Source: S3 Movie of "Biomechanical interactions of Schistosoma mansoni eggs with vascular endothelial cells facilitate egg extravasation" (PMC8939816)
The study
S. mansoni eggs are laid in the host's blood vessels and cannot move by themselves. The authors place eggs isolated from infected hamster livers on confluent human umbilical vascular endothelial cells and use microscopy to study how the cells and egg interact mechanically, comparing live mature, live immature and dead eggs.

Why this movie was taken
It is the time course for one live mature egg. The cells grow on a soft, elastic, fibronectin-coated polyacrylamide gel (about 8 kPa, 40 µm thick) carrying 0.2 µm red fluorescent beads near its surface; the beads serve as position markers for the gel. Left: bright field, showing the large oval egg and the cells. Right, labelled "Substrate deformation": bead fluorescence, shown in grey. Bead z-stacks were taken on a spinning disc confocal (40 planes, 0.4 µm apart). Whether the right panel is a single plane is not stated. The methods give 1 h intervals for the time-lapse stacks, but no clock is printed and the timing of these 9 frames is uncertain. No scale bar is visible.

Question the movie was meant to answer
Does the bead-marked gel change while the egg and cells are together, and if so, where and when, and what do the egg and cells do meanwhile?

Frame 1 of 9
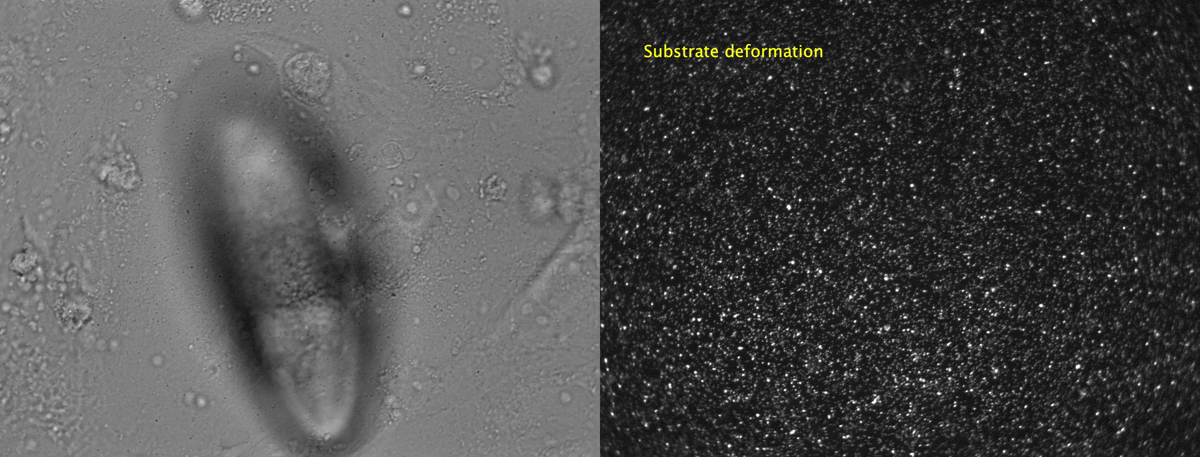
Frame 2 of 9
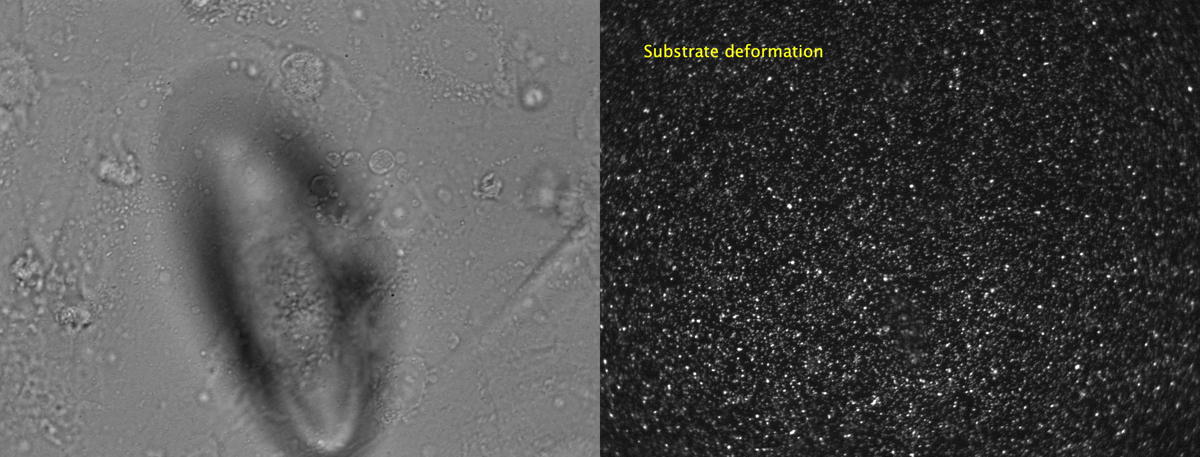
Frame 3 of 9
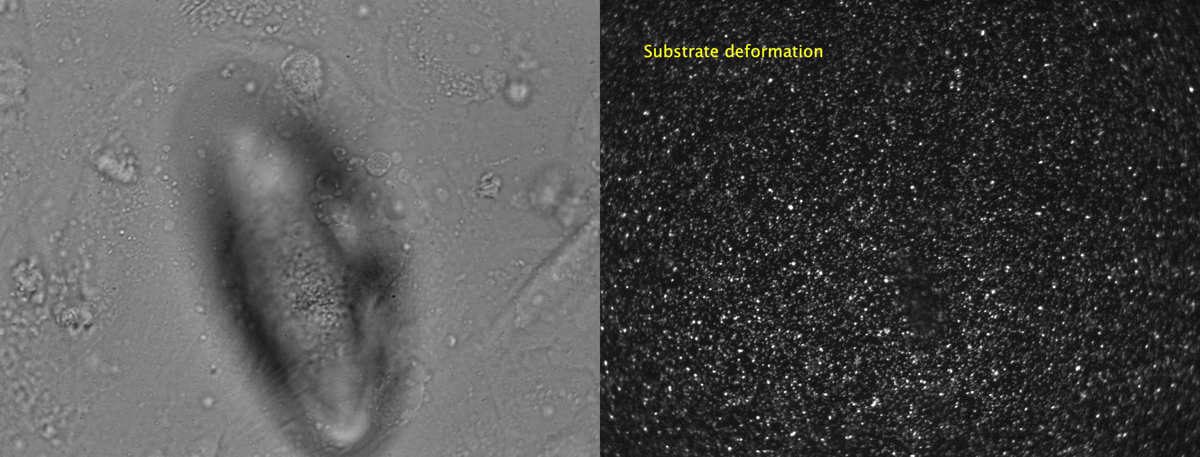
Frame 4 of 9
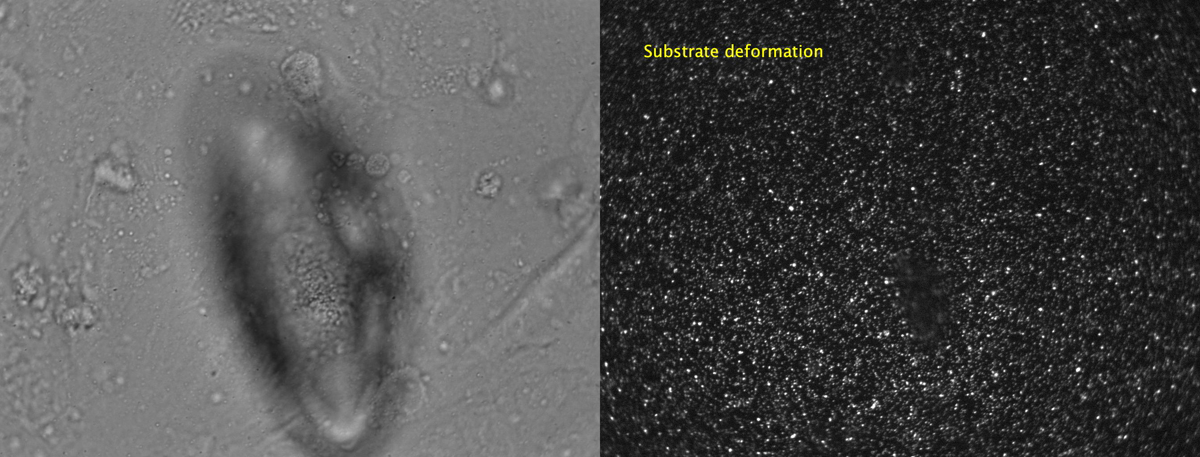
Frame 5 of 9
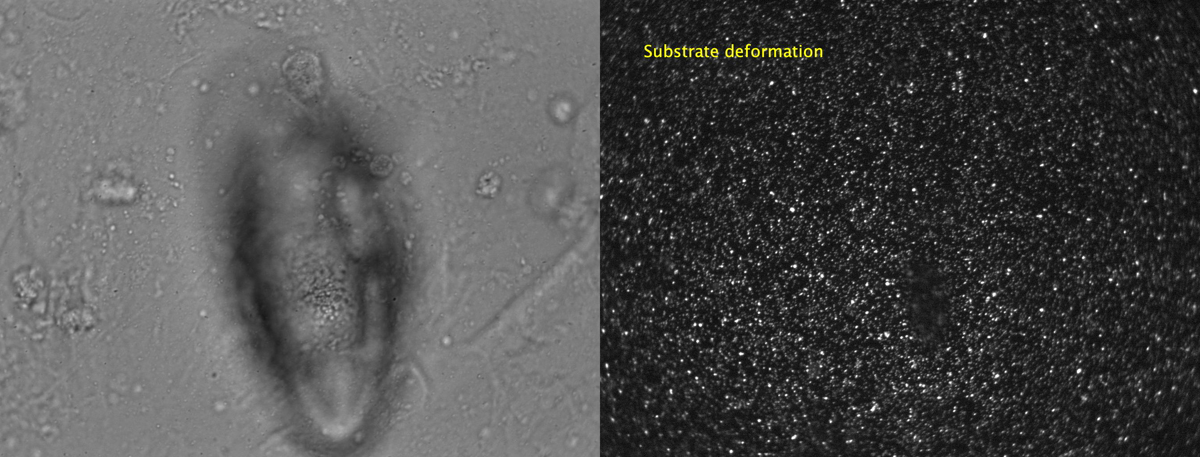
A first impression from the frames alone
The indentation appears late and grows in steps, unlike the immediate dent expected from constant egg weight. Seen: the bead carpet has no gap in frame 1. A faint patch appears in frame 2, a distinct gap in frame 3, a larger one in frame 4, and a darker, longer one in frame 6. Established: an elastic gel loaded by a constant weight should deform almost at once, and the buoyant weight of an egg does not change over such a series. Inference: the load on the gel rises after contact. Cells gripping the shell could pull the egg down, or the cells beneath could thin or part so that the load concentrates on a smaller contact. Slow fluid flow in the gel or settling through a soft cell layer could mimic a delay, so weight is weakened as the sole cause but not excluded.

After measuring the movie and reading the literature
Gel dent under egg deepens and moves
In one movie of one live schistosome egg, the soft gel starts flat and gains a growing dent, as the paper already plots; the dent also moves, partly lets go of its first spot, and turns in the same direction as the egg, but what causes this was not tested.

The cause cannot be settled from this movie: it shows one egg, with no myosin inhibitor, cell-free gel or inert bead, and the paper's other two movies carry no beads.

A schistosome egg cannot move by itself, so a dent in the gel beneath it must come from its weight or from the cells around it. The first reader noted that the dent appears late and grows in steps, and argued that weight should dent an elastic gel at once.

The late onset is real in this egg. After drift correction, bead contrast at the future dent is normal in frame 1 and falls in frame 2; the weakened area then grows from 743 to 4897 pixels, while two control patches stay near 1. Steps are not supported: six of eight intervals rise, two fall, and one fall coincides with a focus gradient.

The dent is also not one fixed object. A larger dent forms about 35 pixels from the first, whose contrast recovers from 0.58 to 0.75-0.83 over frames 3 to 5; its lower half reaches 0.82-0.88. That release is partial: the whole patch stays below every control. A stronger recovery figure I first obtained used pixels selected for having recovered, and the bead-pattern match was never lowered, so neither is used as proof. Later the dent travels back over the first site and its axis turns about 28 degrees, while the egg turns the same way by about 17 to 21 degrees. The egg hardly turns during frames 1 to 4, so rotation does not explain the dent's start or first jump.

Weight looks too small: with an assumed density it would dent this gel by nanometres, whereas the paper plots a peak near 1.8 micrometres. The best inference is that cells press the egg down with shifting contact. A junction gap under the egg may share in this, and a single bead plane cannot prove that total load rises.

The main result is already in the source paper. Fig 5B shows this egg with no dent under it at 0 h and a growing one later; S4 Fig plots depth and volume; S6 Fig draws cells pushing the egg down; and the text says so. Dead eggs give less perpendicular stress, not none.

What remains is small: relocation with partial release, and later co-rotation, in one egg, not discussed in the passages read. Tracking dent and egg axis in z-stacks of many live and dead eggs would show whether cells steer the egg or the dent merely follows its shape.

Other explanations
1. Constant egg weight alone: about 2%. Absent at frame 1 and too small by estimate; density assumed.
2. Gel creep or drainage under constant load: about 5%. Drainage estimated at seconds to minutes with assumed diffusivity. Partial release points to elastic behaviour, but incomplete release leaves room.
3. Cells thinning or parting beneath the egg: about 10% as main cause, likely contributor. Fig 6D shows a gap by 4 h. Redistributes load; not tested in this movie.
4. Relocation or tilt without rising total load: about 10%. Relocation is seen; a planar image cannot separate it from rising load. S4's volume rises from about 0.2 to 4, though its um3 unit looks too small for this dent.
5. Focus, bleaching, drift or egg shadow: about 3%. Two control patches are stable; the paper's xz view shows beads lower at 4 h. Frame 5 remains doubtful.
6. Miracidium movement: not tested. Immature eggs give similar perpendicular stress.

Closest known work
Nearest: PMC8939816 (source; opened in passages): same egg, same late growing dent, same conclusion of cell pushing. Left as new: only dent relocation with partial release and its turning with the egg, in 1 egg.
PMC8039384 (opened in passages): review citing Yeh 2018; downward pushing during leukocyte transmigration and raised tension with anti-ICAM-1 beads. Same kind of mechanics, different object.
PMC11876127 (opened in passages): later egg-extravasation review citing the source; no dent dynamics in passages read.
PMC6306409 (opened in passages): endothelial migration over eggs long proposed; no gel forces in passages read.
PMC9189428 (search result only): monocytes themselves indent a substrate.

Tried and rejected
Discrete steps: 2 of 8 intervals fall, one with a focus gradient. Full recovery of the first patch: rejected, selection-free test shows partial release. Bead-pattern correlation as recovery evidence: rejected, not lowered while dented. In-plane convergence: at or below 0.62 px, within fit residual of 0.3-0.9 px. Egg-dent angle correlation of 0.92, and 0.99 for f3-f9: smooth trends, no statistical weight; egg and dent x-position correlate only 0.40. Clock time by matching Fig 5B/6D: 30 min versus 1 h not settled. First left-rim fit failed in frame 2, repaired. First registration script failed.

